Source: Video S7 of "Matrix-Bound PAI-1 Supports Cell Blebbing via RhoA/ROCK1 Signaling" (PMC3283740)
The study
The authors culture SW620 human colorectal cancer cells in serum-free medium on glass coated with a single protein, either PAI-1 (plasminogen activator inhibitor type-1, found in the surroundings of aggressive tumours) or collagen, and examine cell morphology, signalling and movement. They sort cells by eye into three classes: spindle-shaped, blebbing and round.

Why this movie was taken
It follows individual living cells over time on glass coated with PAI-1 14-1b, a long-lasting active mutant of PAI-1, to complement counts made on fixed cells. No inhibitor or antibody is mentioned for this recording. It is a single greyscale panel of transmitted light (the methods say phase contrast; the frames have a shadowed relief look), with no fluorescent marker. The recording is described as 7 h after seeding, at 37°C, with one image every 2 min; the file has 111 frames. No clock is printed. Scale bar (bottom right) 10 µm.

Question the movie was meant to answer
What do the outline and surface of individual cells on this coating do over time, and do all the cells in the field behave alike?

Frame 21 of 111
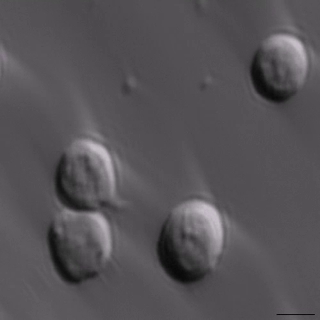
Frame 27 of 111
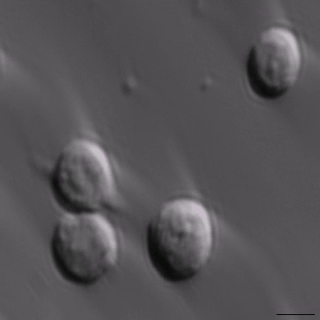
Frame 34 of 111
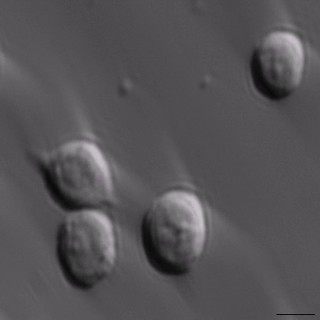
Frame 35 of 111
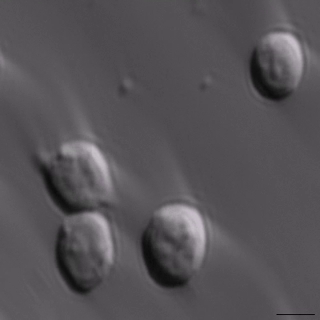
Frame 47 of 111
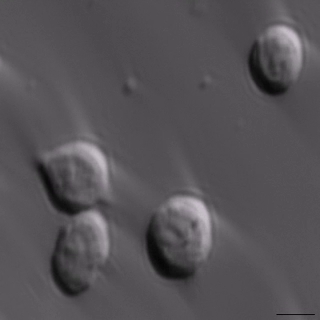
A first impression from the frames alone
A cell starts toward a two-pointed shape, holds one end for about two hours, then reverts to an oval. Seen: a thin process grows beside the contact (frame 21), then a second appears on the roughly opposite flank (frames 26-27). The second broadens into a cone, is notched, blunted and rebuilt near the same place, and is gone by about frame 94, when the cell is a smooth oval. Inference: the cell tried to establish a spindle axis but could not stabilise both ends. The repeated use of two sites suggests a cortical or adhesive memory that outlasts each retraction. The same cell would probably be scored differently in frames 1, 47 and 111, so fixed-time counts on this coating could mix committed spindles with passing attempts.

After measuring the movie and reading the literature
One cell briefly points, then rounds up again
One of four rounded colon-cancer cells on a PAI-1 coating puts out small points on two nearly opposite sides, keeps a pointed shape for about two hours and then rounds up again, an event the authors already show as their example of reversible shape change.

What cannot be tested comes first. The movie has no actin, adhesion or reflection signal, so whether the points grip the glass and why they fail is unknown. The proposed site memory needs a full retraction followed by regrowth; none was found.

The shape change itself is real, in 1 of 4 whole cells. The upper cell of the touching pair is oval for the first dozen frames. A small process beside its neighbour appears around frames 14-16, a second emerges on the upper-left flank at 26-27, and that flank becomes a cone. Its left edge moves out about 20 px, or 5 um, and comes back (50.9, 31.3, 35.9, 51.2 px in successive windows). Width is above baseline for about two hours. Neither tracked control forms a cone, though the large cell's edge drifts by 9-11 px, so position alone is not specific. There is no splice or brightness step.

Two parts of the first reading change. The cell does not keep only one end: the point beside the contact persists to about frame 78, so both coexist for about 100 minutes, and only in the last 20-30 minutes is the outer cone alone. And the cone is not lost and rebuilt: it is bumpy and notched at times but never returns to the oval outline between frames 32 and 86. One lasting attachment would suffice. Evidence for it is mixed: sideways spread is smaller in frames 32-66 (sd 1.2 against 2.3-2.4), but frame-to-frame steps are not (1.0 against 0.9 px), and the spread returns to 2.2 later.

The best reading is an incomplete, reversible attempt to polarise. In Video S8 one cell sends out one thin process, then an opposite one, and becomes a lasting spindle. The full transient two-point sequence repeats in 0 of 3 other live movies. The relief optics also favour lines near the axis of these points, so other processes could be missed.

The main event is not new. Figure 5E stars this same cell and describes a blebbing-to-spindle transition and back; the text contrasts it with S8. Left over are the second point, the order of loss and the durations, in one cell. That fixed-time counts could mix passing and committed shapes is possible, since no rule for partial shapes was found, but Figure S1 shows almost no spindles on PAI-1 at 3-6 h, so it would have mattered little then. One reverting cell gives no rate. Related two-ended spreading and amoeboid plasticity are known elsewhere. Interest is low.

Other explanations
1. One or two lasting point attachments, with passive deformation of a rocking round cell and no polarity programme (about 25%; overlaps the main reading). For: the cone's left edge has a smaller sideways spread in frames 32-66 (sd x 1.2) than before or after (2.3-2.4). Against: frame-to-frame movement is not reduced (median |dx| 1.0 px against 0.9 before, and 1.0 in the upper-right control), the spread is 2.2 again in frames 67-90, and vertical spread is 2.7 px. Anchoring is therefore only suggested. Thin processes also extend before the cone forms (frames 21, 26-27).
2. Relief-optics fold or tilt only (under 5%). Against: a 5 um outline change for 2 h. But directional bias is real: maximum-contrast lines run at about 40-54 degrees below horizontal, near the 28-32 degree axis, and clear processes in S6 and S8 run broadly the same way. Processes in other directions may be missed, so the choice of just two sites is weak evidence.
3. Contact guidance by fixed streaks (49 degrees), about 5%: not separable from the optical direction.
4. The neighbour sets the contact-side point: the contact thins around frames 72-90 as the spur fades; the S8 cell needed no contact. Cannot tell, n = 1.

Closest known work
Nearest: PMC3283740 (source; opened): same cell, same event. Left as new: only the second point, the order of loss and the durations, in one cell.
PMC3492328 (opened, passages): untreated SW620 are spherical and blebbing; PDGF + Y27632 stops blebbing and elongates them; elongated means at least twice as long as wide with a protrusion. Same line and shapes; drug-driven, and no spontaneous reversal in the passages read.
PMC7463699 (opened, passages): FAK-depleted spreading Rat2 fibroblasts form two opposed protruding regions. Same two-ended geometry; other cell, coating and a gene depletion.
PMC6089916 (opened, passages): amoeboid cells switch between blebby and pseudopodal states, in 3D. Similar reversibility; other setting.
PMC5662575 (abstract only): contact guidance set by individual protrusions.

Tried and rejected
Whole-cell segmentation broke on low-contrast sides and was dropped (19). A first edge tracker was clipped at the crop top and replaced (22, then 29, 34). Phase-correlation particle drift gave an error (4); template tracking was noisy, scores 0.3-0.6 for one particle (7), so tips could not be referred to the glass. Reduced jitter as proof of anchoring: not supported by frame-to-frame steps (34). Streak guidance could not be separated from shear direction (23, 34); S8 had no usable background. Duplicate or splice explanation rejected (4, 7). Not run: a per-frame outline of the lower cell, and measured (rather than by-eye) shapes in S6 and S8.

